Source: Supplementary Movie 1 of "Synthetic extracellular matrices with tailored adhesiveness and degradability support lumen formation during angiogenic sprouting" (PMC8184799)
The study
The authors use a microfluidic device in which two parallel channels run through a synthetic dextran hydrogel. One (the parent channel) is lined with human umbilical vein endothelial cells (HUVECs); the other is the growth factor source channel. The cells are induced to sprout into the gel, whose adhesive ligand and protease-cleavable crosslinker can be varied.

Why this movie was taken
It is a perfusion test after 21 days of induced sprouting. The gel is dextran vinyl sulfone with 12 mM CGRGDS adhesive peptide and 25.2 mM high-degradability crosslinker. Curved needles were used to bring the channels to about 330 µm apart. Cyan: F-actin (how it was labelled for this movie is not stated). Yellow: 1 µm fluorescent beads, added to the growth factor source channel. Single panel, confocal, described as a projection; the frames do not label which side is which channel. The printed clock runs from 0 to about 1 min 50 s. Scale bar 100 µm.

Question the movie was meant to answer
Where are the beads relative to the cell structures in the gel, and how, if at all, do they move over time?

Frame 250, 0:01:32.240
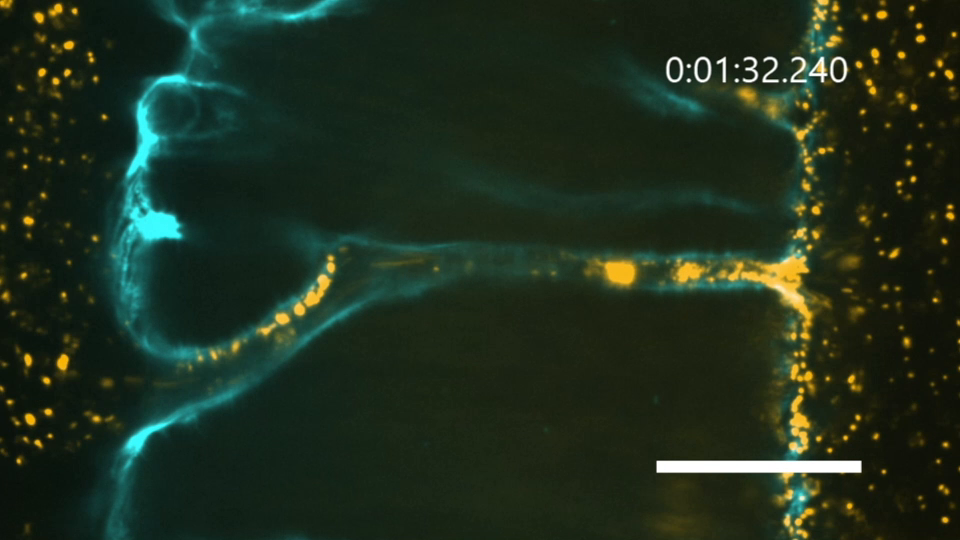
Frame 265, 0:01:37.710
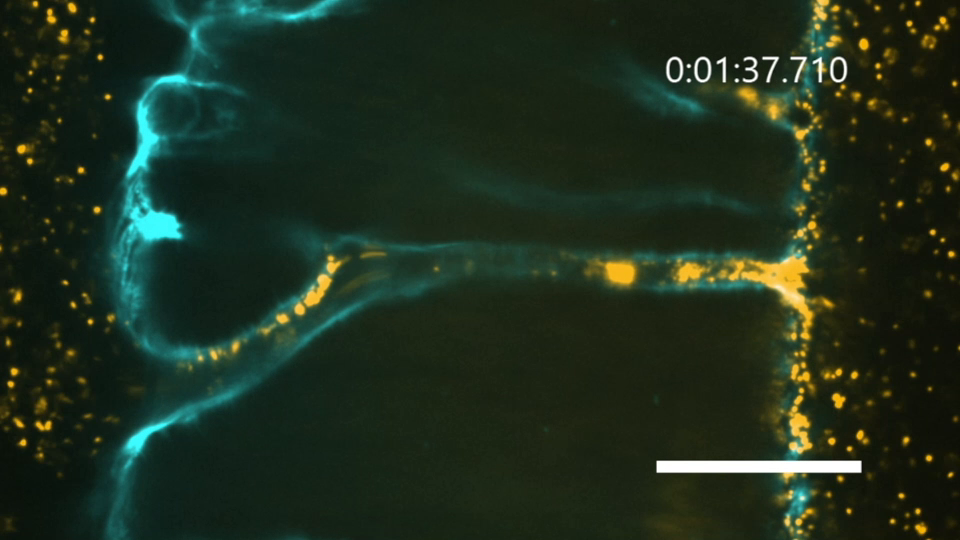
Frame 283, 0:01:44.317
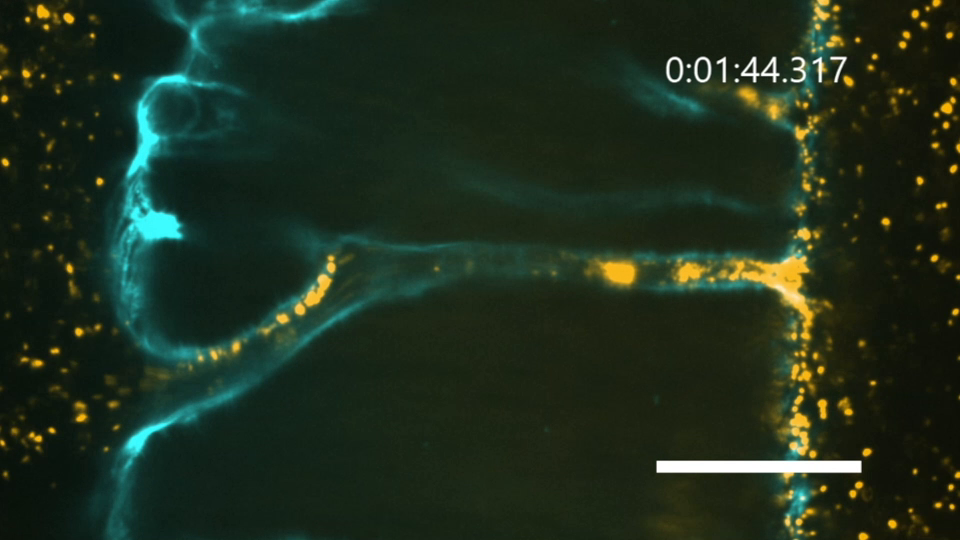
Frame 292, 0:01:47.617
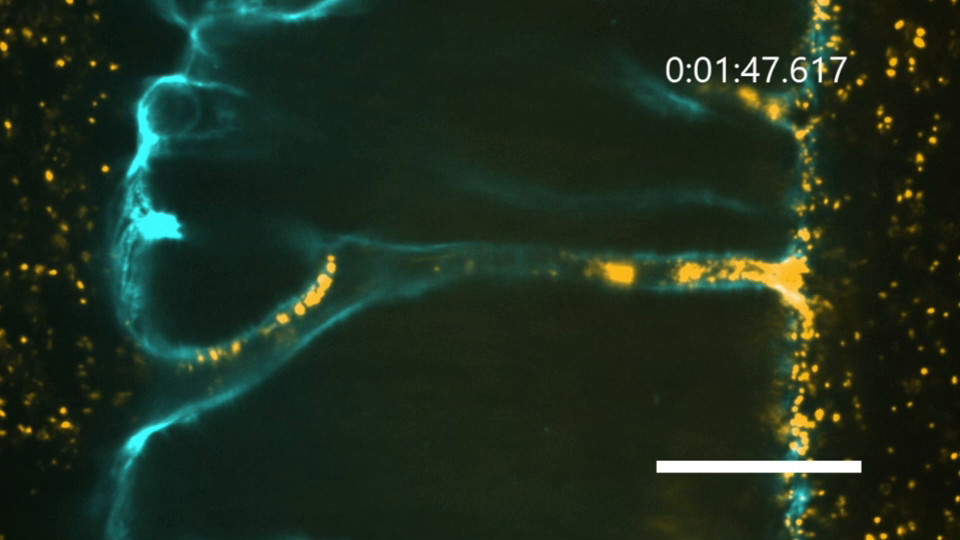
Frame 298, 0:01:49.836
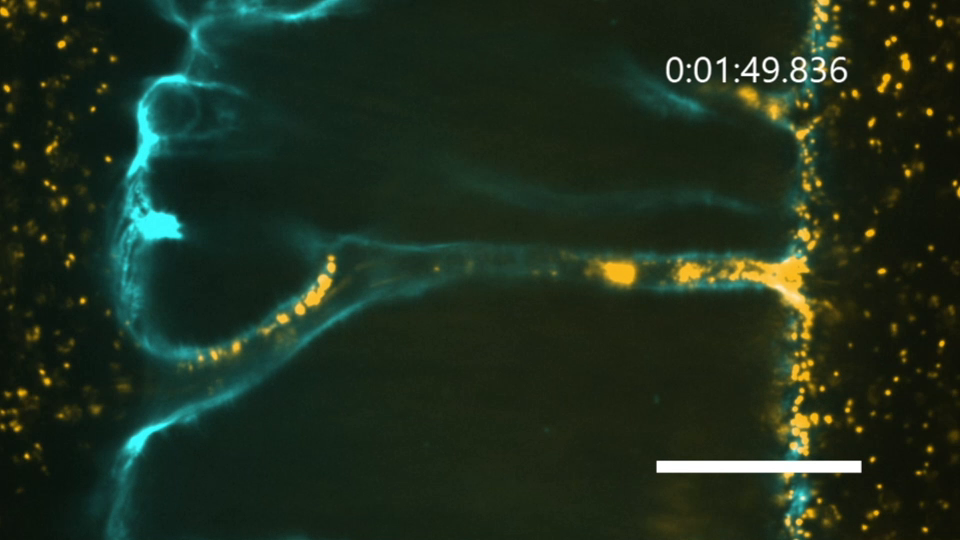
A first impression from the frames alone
Beads creep toward the source wall and collect where channel flow and tube suction may cancel. Frames: a loose row of beads and a few doublets stay recognisable for many scans here and creep toward the wall. Beads near the mouth cross similar distances in one scan. The largest group of wall-stuck beads lies at about the same level. Established: when flow passes a sink in a wall, a stagnation point forms downstream of the sink, where fluid arrives at the wall and splits, part turning back to the sink and part going on. Inference: source flow runs down the channel, so that point should lie below the mouth. It would explain both the slow approach and the local deposit without seepage into the gel, which the notes proposed. In a sprouting culture, such a point would also be a low-shear patch for endothelial cells.

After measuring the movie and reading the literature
Flow splits on the wall beside a tube's mouth
Just downstream of where one lab-grown vessel drains a larger channel, drifting beads approach the channel wall slowly and part in two directions, some turning back toward the vessel and the rest carrying on; beads also stick nearby, but the split was not shown to cause that.

A vessel grown across a gel drains fluid from a larger source channel. The first reader saw beads creeping to the source wall below the vessel's mouth and proposed that channel flow and suction cancel there, collecting beads.

Two tests went against parts of this. Creep toward the wall is not special to that level: 42 of 42 tracked beads in the bottom band also move toward the wall, at similar speed. And sticking does not follow delivery: tracked arrivals per length of wall were similar at 360-400, 400-455 and 478-540 px (8, 14 and 10 beads), yet stuck area grew by 27, 38 and 4 µm2 per 10 µm. Changing the flow, viewing in depth, and looking in a second device could not be done.

The central claim, a reversal along the wall, holds. A level chosen from the first half of the movie (y 382 px) was tested on the second half: 9 of 14 beads starting above it turned up toward the mouth, and 28 of 28 below it went down; the reverse exercise gave 7 of 8 and 28 of 29. Above the mouth only 1 of 27 moved up. The level lies 51-57 µm below the mouth centre and shifted by about 4 µm during the movie. Displacements measured without linking beads show the same. At the outlet, outflow meets a sharp bead-free boundary, a likely mirror case that I did not count.

The cause is inferred. A viscous model with one sink puts the split near the right place but predicts almost no wallward motion lower down; an added wallward component is needed. Channel geometry, an opening outside the frame, or seepage could supply it. A wider supplementary image, apparently of the same device flipped, shows a faint structure at the source wall about 235 µm beyond the mouth. The claim that seepage is not needed is unproven.

Stuck beads did increase at the mouth lip and at 360-455 px, but the largest group sits 12-32 µm below the split, was partly present at the start, and nearly all its growth came in the first third. A sticky patch explains this at least as well. Low shear was not measured at the wall.

Nothing here bears on living cells: they were fixed before the bead test.

The source paper analyses flow only inside the tube; its Fig 5a shows the same beads without comment. Stagnation at vessel branches and its effect on sprouting are known. What remains new is one tracked example beside a self-formed tube: ordinary fluid mechanics, useful for reading bead perfusion tests, and of modest interest.

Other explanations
1. Sticky or rough wall patch (bright actin, earlier beads) as the cause of the deposit, about 55%. For: similar arrivals but tenfold different gain; peak overlaps brighter actin and an initial deposit. Against: growth also at 360-400 px and the lip.
2. Oblique or curved channel, or flow out of the projection, for the residual creep, about 50%. For: below the split in-plane motion does not balance. Against: cannot be tested from one view.
3. A second opening, about 30% as a contributor. For: Supp Fig 18a, apparently the same device flipped, shows a faint structure at the source wall about 235 µm beyond the mouth. Against: adding a second sink fitted poorly.
4. Seepage through the wall, about 15% as a contributor. For: wallward velocity extrapolated to the wall is non-zero at 400-455 px (-0.71 [-1.05,-0.38]) and 478-540 px (-0.41 [-0.77,-0.14] µm/s). Against: it includes zero near the split (-0.24 [-0.68,0.01]); authors say beads did not enter the gel, which does not exclude water.
5. Drift, under 1%. 6. Repeated frames or mislinked beads, under 2%: repeats removed, and unlinked displacements reverse too.

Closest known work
PMC6680389 (opened at relevant passages) is nearest: impinging flow at a microfluidic vessel bifurcation, with stagnation pressure and near-zero shear, and its effect on sprouting of live endothelium. Same: a stagnation zone at an endothelial branch. Differs: designed branch, stagnation estimated computationally, no tracked beads or deposits. What is left as new: a bead-tracked split beside the mouth of one self-formed tube in a synthetic gel. PMC11356079 (abstract only): clot accumulation in bifurcating microvasculature. PMC6102238 (abstract only): clog growth at pore entrances with particles redistributing between pores. PMC8184799 (source, opened): flow inside the tube only.

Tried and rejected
Drift and repeated frames. The inviscid uniform-flow-plus-sink model, the rule the first reader cited, fitted worst; a second sink fitted poorly. Creep only at the split: rejected, 42 of 42 beads creep in the bottom band. Deposit proportional to arrivals: rejected, though only 8, 14 and 10 arrivals were tracked. My first up/down count (16/17, 61/62) used end position and a cut from the same data; replaced by the held-out count. Living response: not possible here, cells fixed. Tracking favours slow beads; unlinked displacement was the check, weak near the mouth. The first script ran out of memory after saving its stack.

